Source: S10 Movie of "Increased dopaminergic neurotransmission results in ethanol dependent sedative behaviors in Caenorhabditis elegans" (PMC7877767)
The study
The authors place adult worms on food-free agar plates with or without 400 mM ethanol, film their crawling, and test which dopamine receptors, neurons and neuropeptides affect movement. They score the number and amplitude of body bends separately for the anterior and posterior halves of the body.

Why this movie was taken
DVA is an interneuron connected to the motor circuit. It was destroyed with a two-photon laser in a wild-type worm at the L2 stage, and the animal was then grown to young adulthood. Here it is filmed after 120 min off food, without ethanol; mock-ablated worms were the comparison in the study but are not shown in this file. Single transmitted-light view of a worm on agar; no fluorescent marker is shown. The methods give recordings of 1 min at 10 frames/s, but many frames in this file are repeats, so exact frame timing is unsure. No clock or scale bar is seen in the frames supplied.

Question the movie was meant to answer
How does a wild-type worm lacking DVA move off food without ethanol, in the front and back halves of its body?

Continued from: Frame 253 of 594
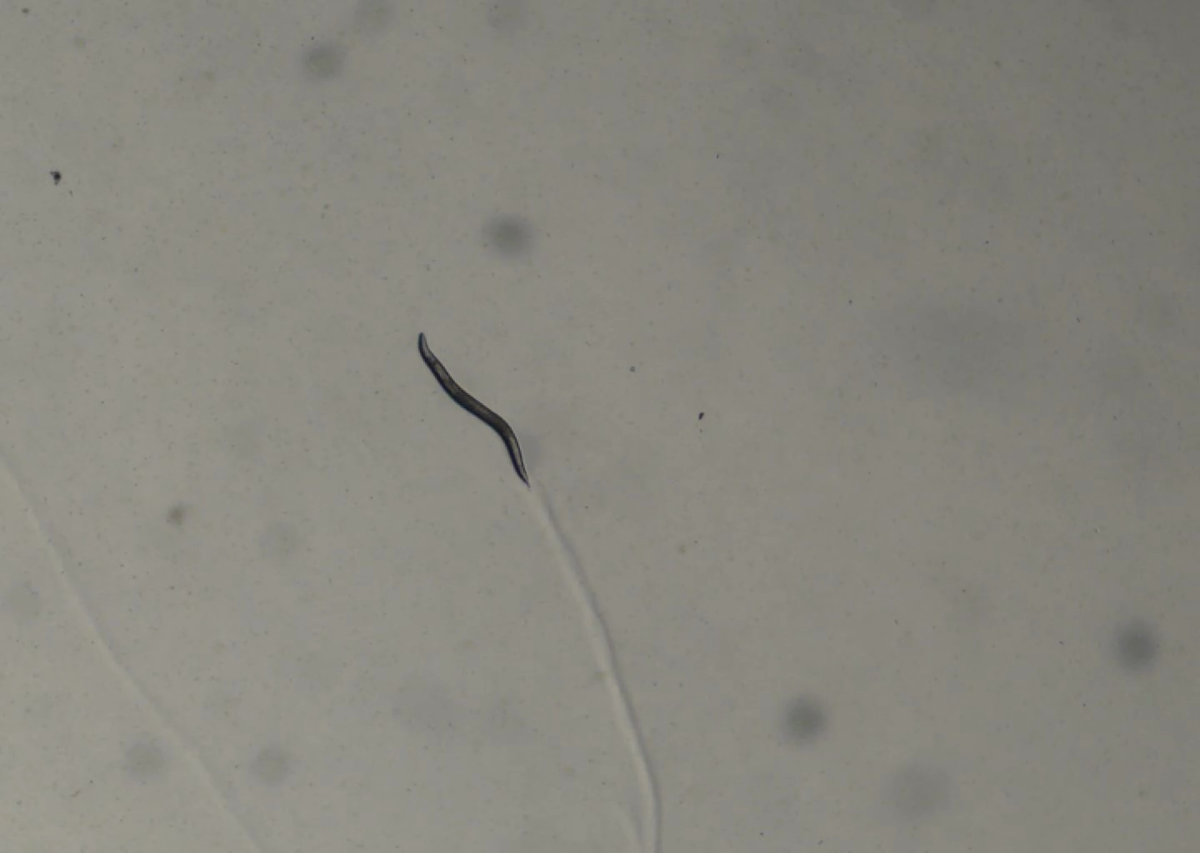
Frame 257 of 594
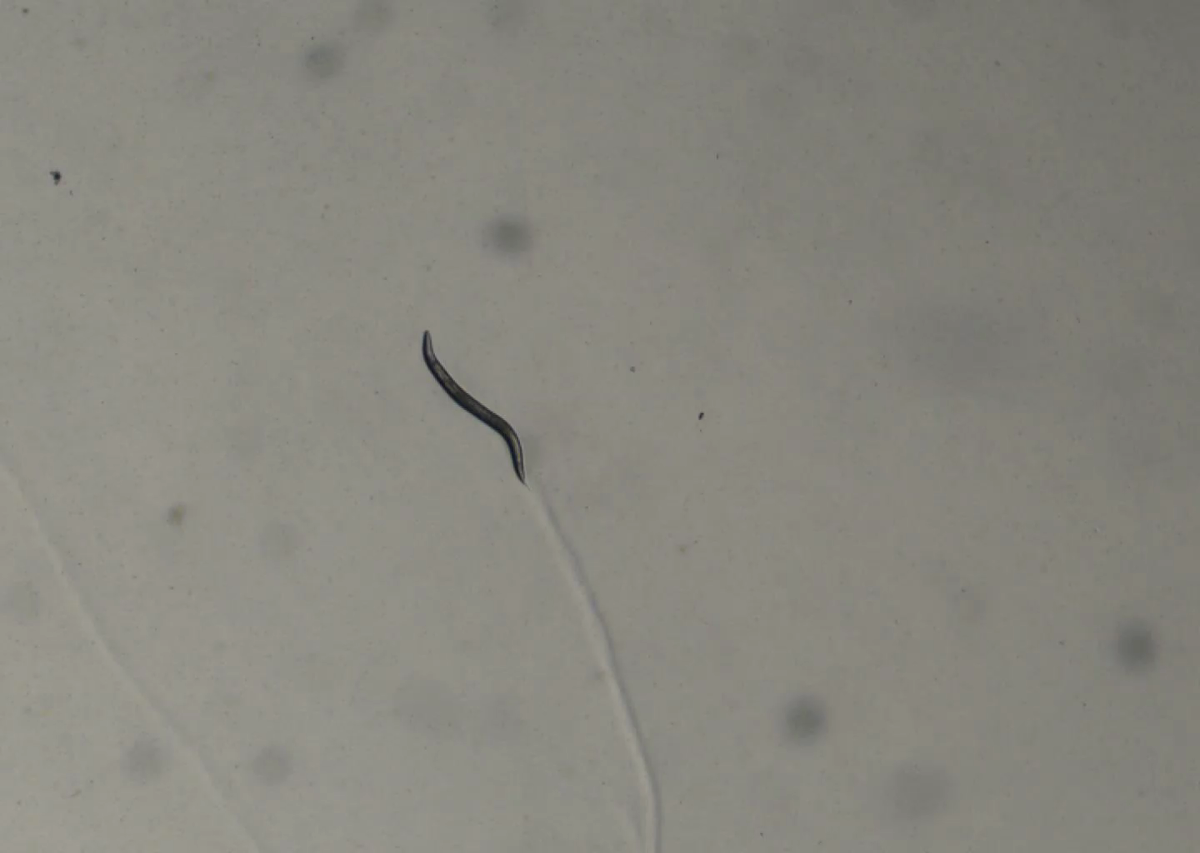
The worm now bends both halves at once, in opposite directions, so the brief mismatch at frame 253 is easing. Its head stays on the new side, and the local bend at the tip relaxes into the longer curve through head and anterior body without deepening the anterior half overall. This fits a new crawling bend whose curvature is spreading into the neck, unlike the weak swing before it that died out, though the step is small.

In the back half, the older bend moves slightly tailward and the rear turns more strongly toward its inner side as the tail swings round. Muscle on that side is probably still contracting, so without DVA the rear can still sharpen an arriving bend as well as relay it. The tail's taper offers another explanation, because a thinner, more flexible region would curve more under the same drive.

The tail tip shifts only a few percent of body length, so this tightening yields almost no forward progress. The interval is too short to judge slip further.

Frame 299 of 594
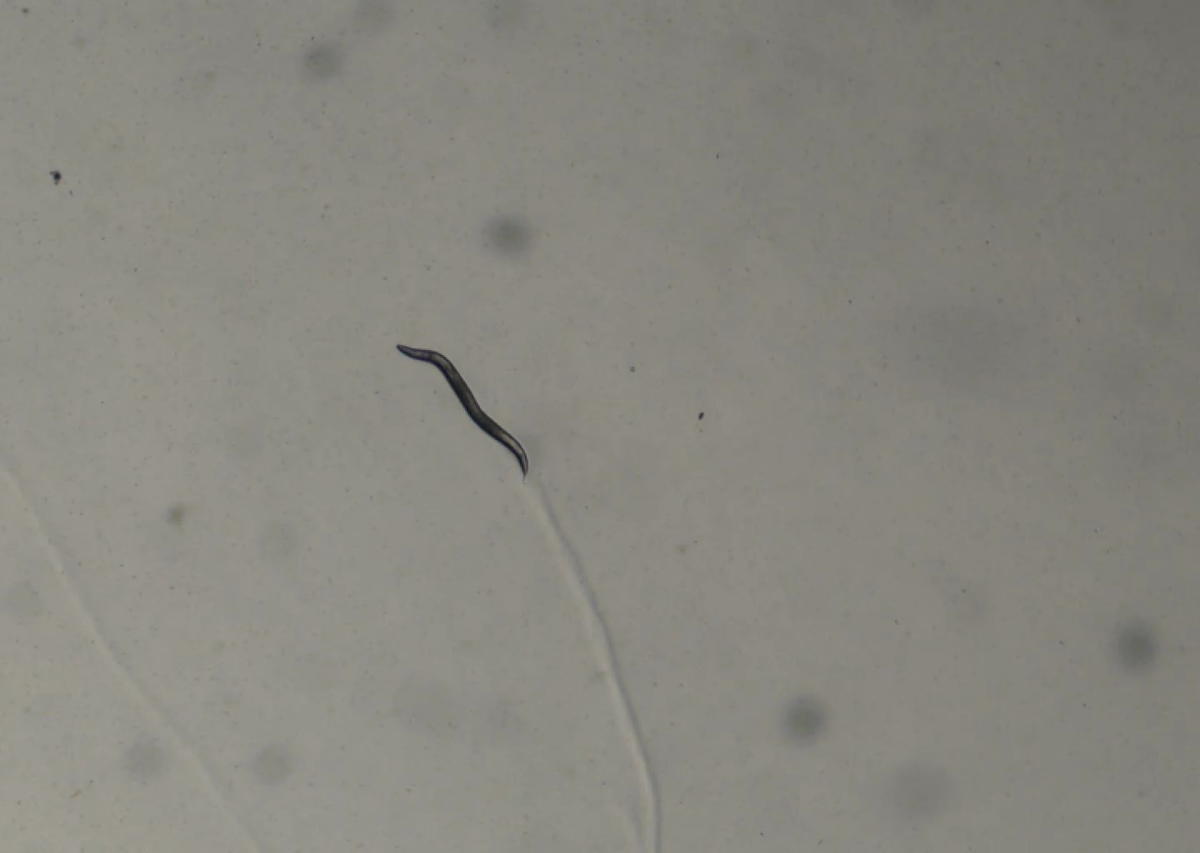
The worm completes the next half-cycle, and three alternating bends now occupy the neck, midbody and tail at once. The head barely moves until about frame 264, then its tip swings over quickly, hooks sharply by frame 278 and is deepest near 286. By 292 the head is straightening while the bend settles into the neck, and by 299 the tip is starting to turn the other way. Head motor neurons have probably switched sides again, this time strongly enough to recruit the neck.

The long anterior curve from frame 257 travels into the midbody but becomes very shallow there, with well under half the curvature of the neck bend. It has still crossed the body in order, so it was a true crawling wave, unlike the weak swing before it. The older bend runs into the tail tip and tightens. Without DVA, the back half still relays a shallow starting bend, but the midbody is nearly straight between a bent neck and a bent tail.

The tail tip moves only about 3% of body length while the midbody bend slides back about a third over the agar, so slip continues despite orderly waves.

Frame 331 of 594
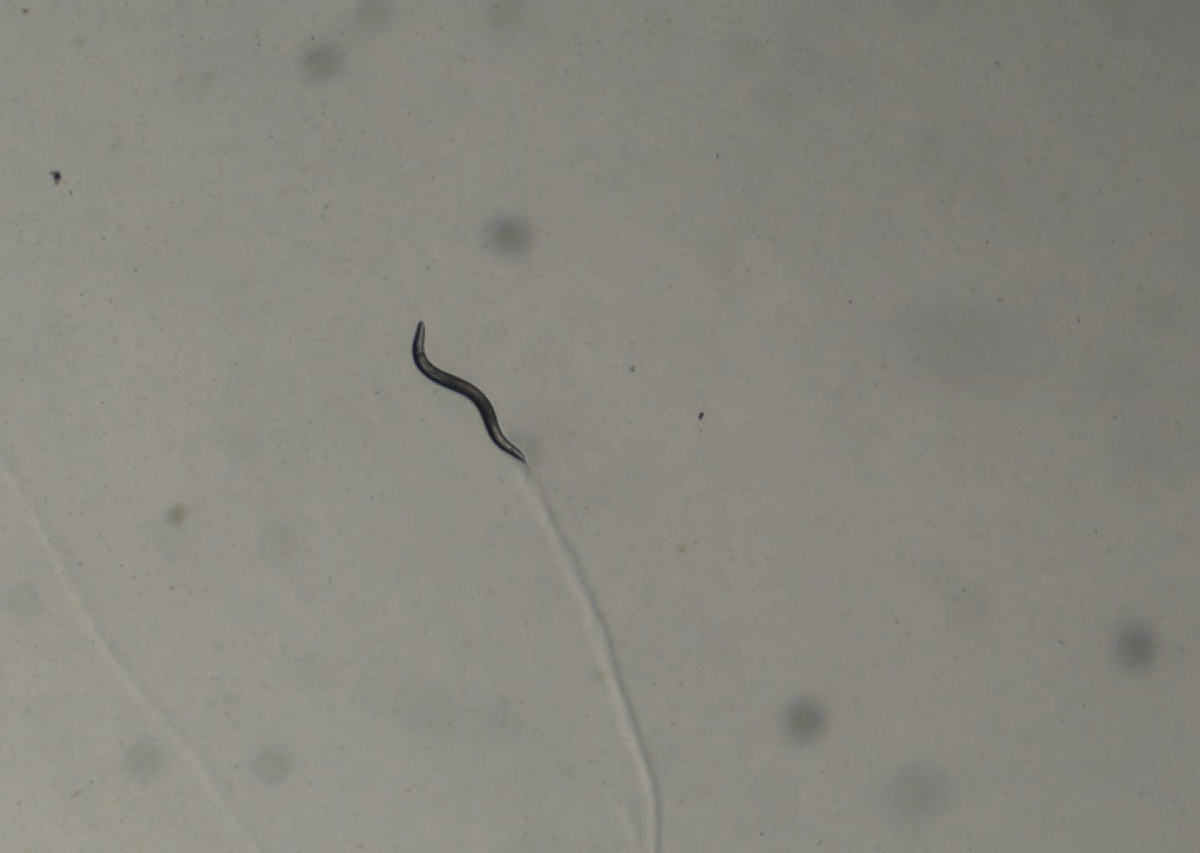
The worm completes another half-cycle and carries its neck bend into the midbody with the depth largely kept, so front and back halves work together without DVA. The head had already crossed to the opposite side by about frame 304. It keeps swinging, more gradually, to a hooked tip near frame 326, and by 331 the tip is straightening as the bend settles into the neck. This swing recruits the neck, which fits head motor neurons switching drive to the opposite muscle side firmly enough to start a full crawling wave.

The shallow midbody bend moves toward the tail and deepens there, while the old tail bend runs off the tip. Local motor neurons probably strengthen the arriving bend, though the thin, flexible tail may also curve more easily. The shallow midbody at frame 299 was therefore temporary.

The tail advances less than a tenth of a body length while the former neck bend slides back roughly a third over the agar. Well-formed bends again yield little thrust, which favours poor grip.

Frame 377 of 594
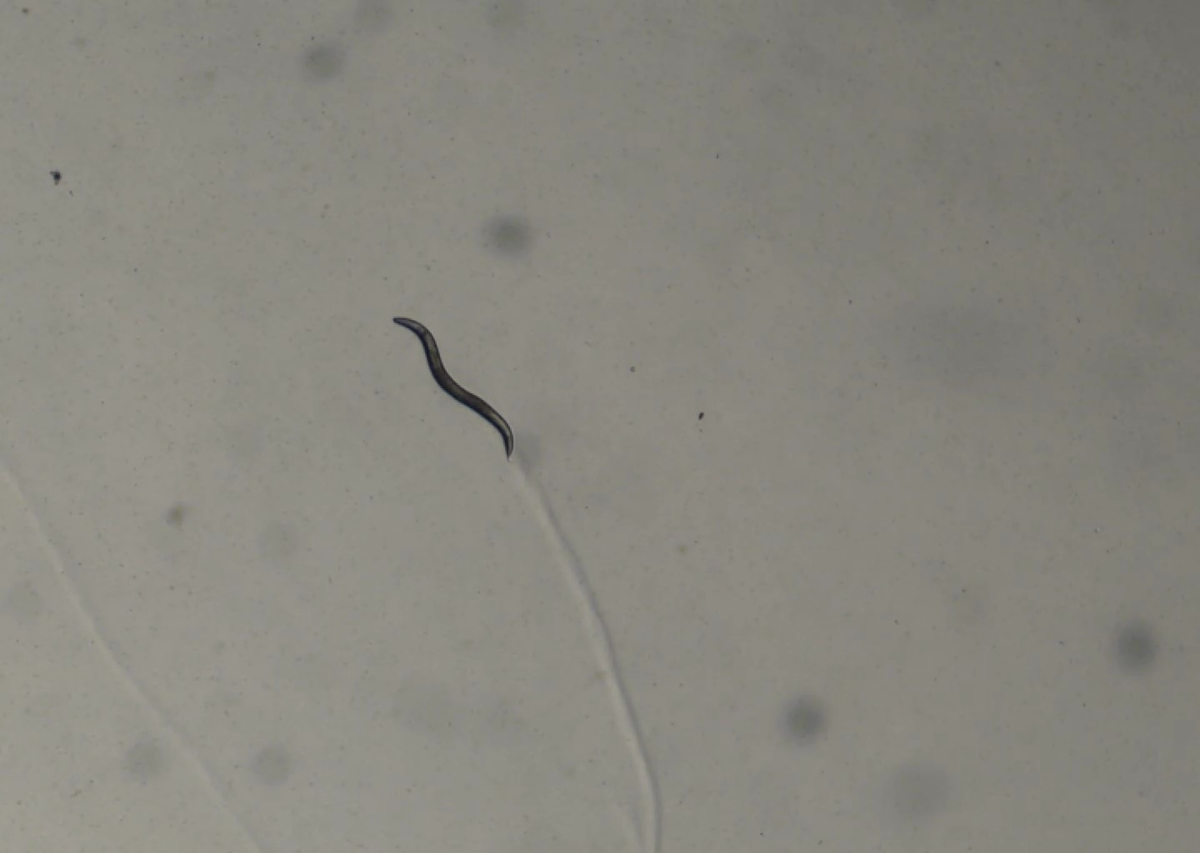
The worm completes another half-cycle, but this time the bend loses depth on its way back. The head straightens and reaches slightly forward until about frame 343. Its tip then turns to the opposite side and hooks by frame 362; the hook snaps partly open at about 367, and by 377 a rounder curve of the head and neck has formed on the same side. Head motor neurons have probably switched sides, with drive to the head tip briefly interrupted before the neck was recruited, so this looks like a full crawling bend.

The previous neck bend was firm, yet its curvature falls by about half as it reaches the midbody. The bend ahead of it enters the tail and stays clearly curved, while the old tail bend runs off the tip by about frame 352. Uneven starting head bends therefore cannot explain all the variable depth: without DVA, midbody drive or stretch feedback may vary from cycle to cycle, although the stiffer, thicker midbody or changing grip could also contribute.

The tail again advances less than a tenth of a body length while the former neck bend slides back about a seventh and the bend ahead of it about a quarter, so slip continues.

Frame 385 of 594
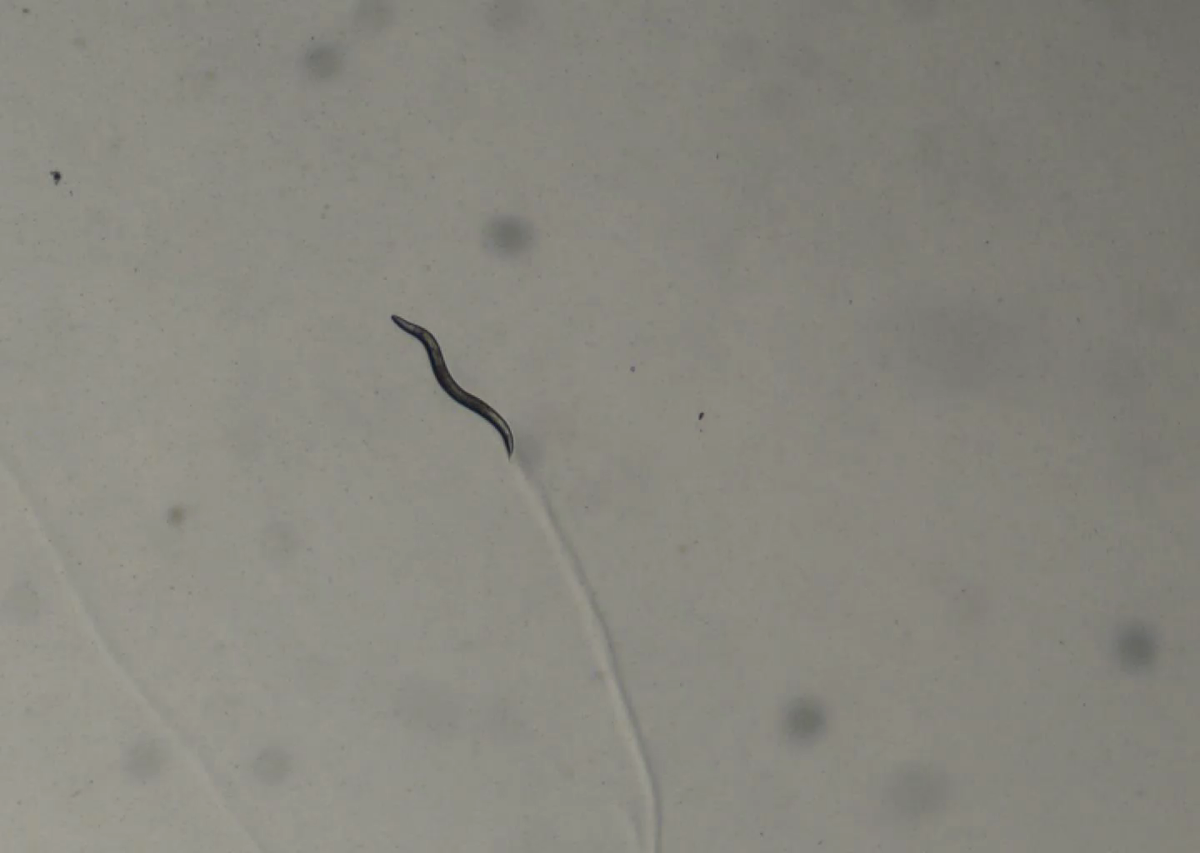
The worm ends its latest head swing and begins to reverse it, while the back half hardly moves. Between frames 377 and 382 the rounded head curve opens quickly. The tip straightens and takes on a slight opposite tilt, then barely changes by 385. The bend itself stays in the neck, so it is being passed backward from the head and not cancelled, unlike the weak swing that died out near frame 253. Head motor neurons are probably releasing one muscle side and starting to drive the other, while neck muscle still holds the older bend.

Behind it, the midbody bend looks slightly more defined than at frame 377, so its flattening may have been partly a passing phase of the wave and not a lasting loss of drive. The tail keeps its curve and its tip stays almost in place. The step is too short to judge slip or any effect of DVA loss.

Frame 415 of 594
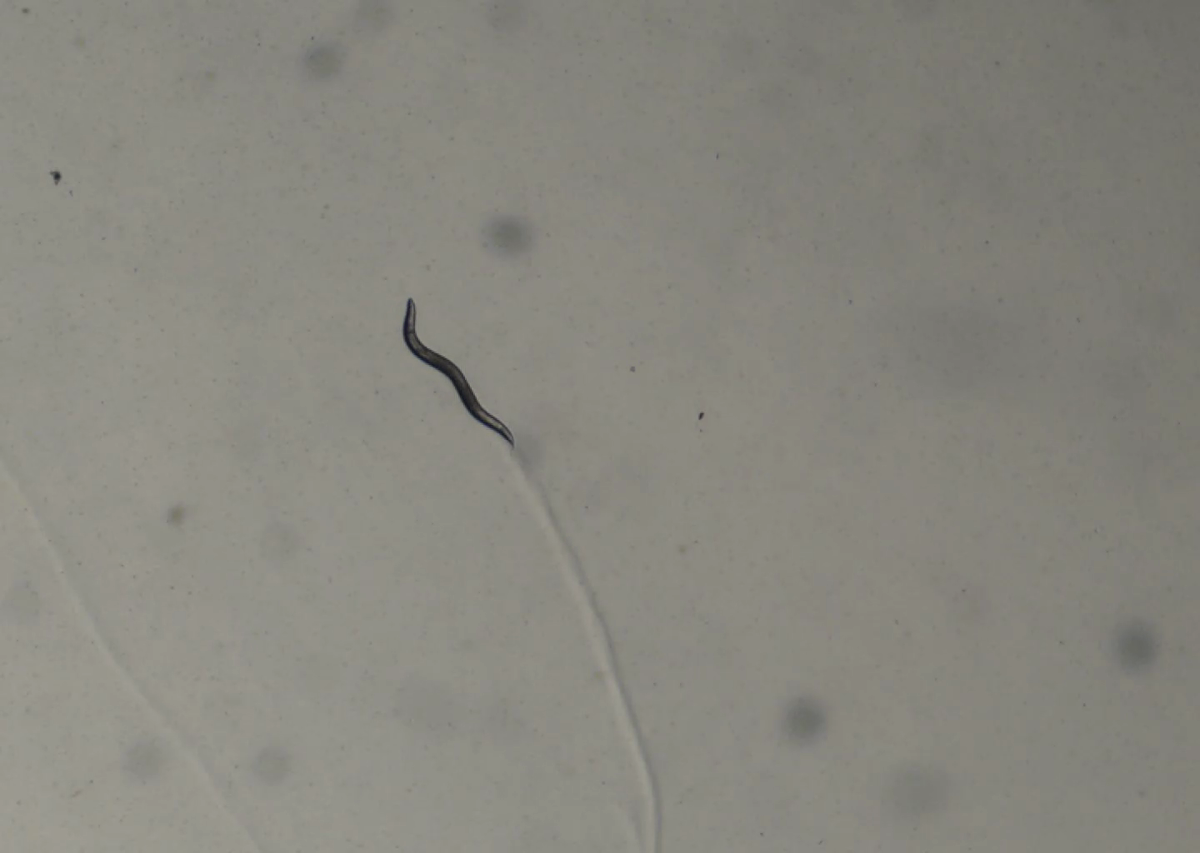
The worm completes the reversal it began at frame 385, and this half-cycle becomes a full crawling bend. The head turns steadily to the new side through about frame 400, deepens more slowly into a hook by 410, and by 415 its tip is straightening while the bend settles into the neck. Head motor neurons have probably switched muscle sides and recruited the neck, as in the earlier strong swings.

The previous neck bend moves into the midbody and stays clear there, though it is gentler than the new neck bend. The bend behind it shifts into the posterior half and is still defined, so the flattening at frame 377 was not passed on as a lasting loss. The old tail bend has mostly run off the tip. Without DVA, segment-to-segment relay again reaches the back half, with moderate depth.

The tail tip advances less than a tenth of a body length while the former neck bend slides back about a quarter, so slip persists. Whether DVA loss contributes cannot be judged without the control.

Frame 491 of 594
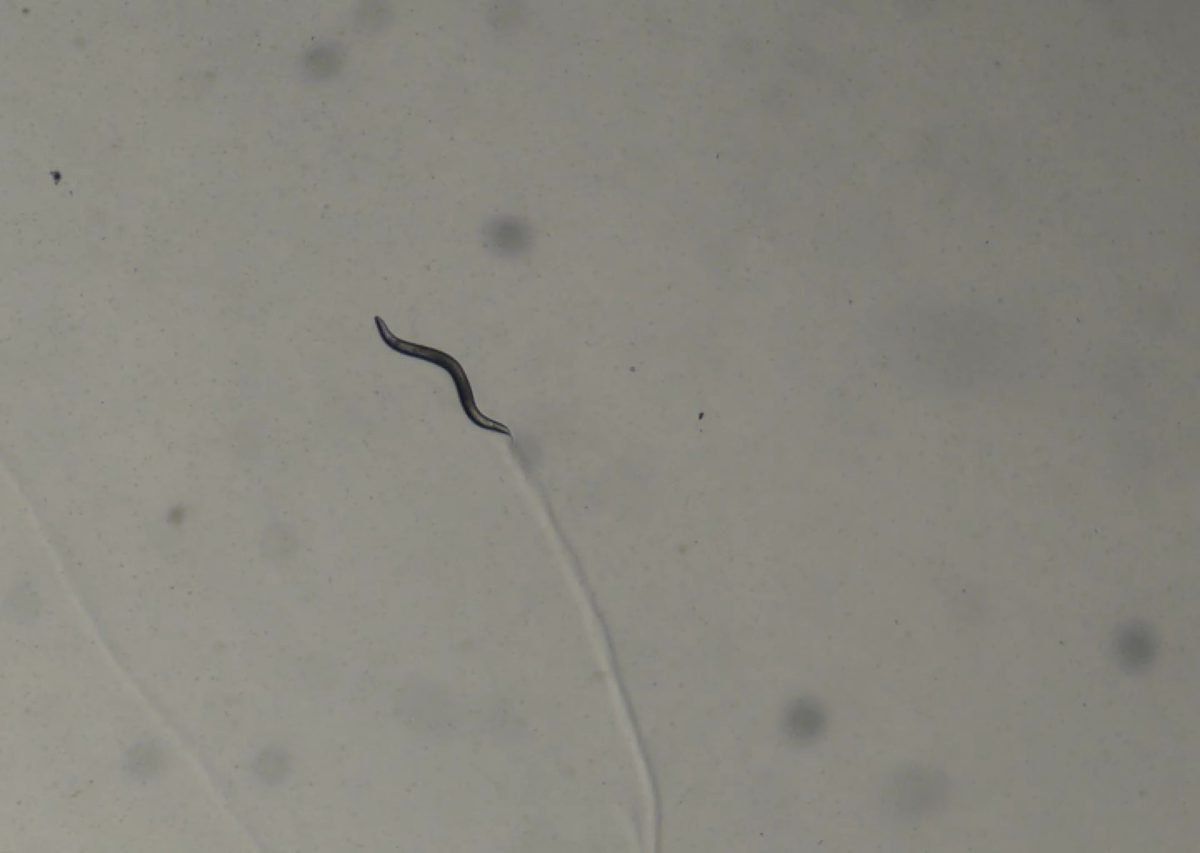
The worm briefly backs up and then returns to forward crawling, so without DVA its motor circuit can still switch direction. The head first makes a weak swing to one side at 421–427 that stays in the tip. From about 430 to 442 every bend behind it moves headward by nearly a fifth of the body: the midbody and posterior bends shift forward along the body and deepen, and a new tail bend appears that is the sharpest rear bend so far. The body centre moves back about 4% of a body length and the head withdraws. In other work, A-type motor neurons drive such backward waves and B-type neurons forward ones [PMC5780044], so drive has probably switched briefly between the two; no trigger is visible.

The bends then stay almost in place until about frame 450. The head curls strongly to one side through about 472 while the old neck bend behind it fades, so head and midbody merge into one long curve by 466. Tailward travel restarts slowly and regains its usual pace by about 480: the tail bend runs off the tip, the posterior bend follows, and by 491 the head has reversed and the midbody is bent fairly deeply.

Both halves bend clearly throughout. Because of the backward step, the body centre gains only about 3% of a body length.

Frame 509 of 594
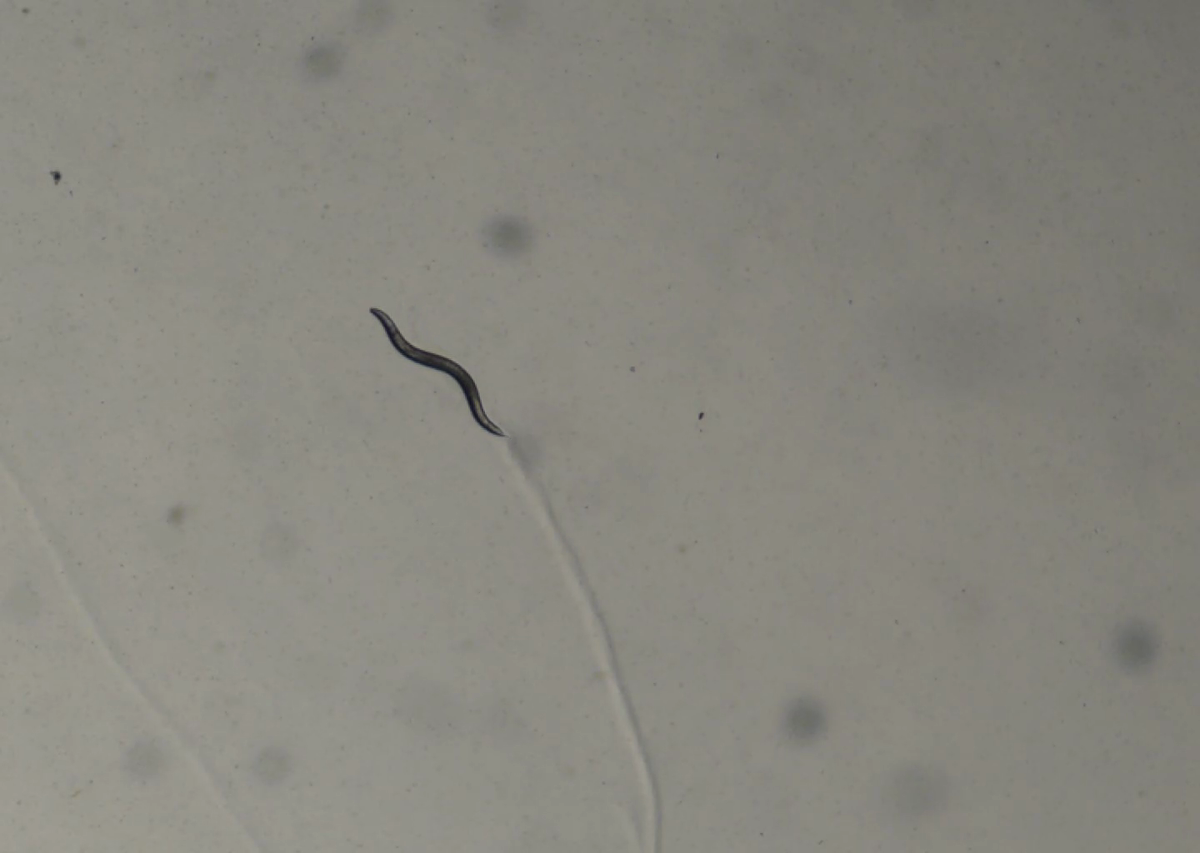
The worm turns its latest head swing into a travelling body bend, so regular forward bending is restored after the brief reversal near frame 435. The head eases at about 493, swings back slightly to the same side by 500–503, then reverses quickly, so that by 509 its tip curves the opposite way. The neck bend stays behind and moves into the anterior body with its depth kept, as expected if neck muscle was recruited before head motor neurons switched sides.

Behind it, the midbody bend shifts a little tailward and becomes shallower, while the posterior bend runs into the tail and keeps its curvature there as the older bend leaves the tip. Waves therefore travel tailward in order without DVA, and the backing does not recur in this interval. The midbody's loss of depth resembles frame 377, so posterior bending still varies.

The tail tip moves only a few percent of body length, again giving little thrust.

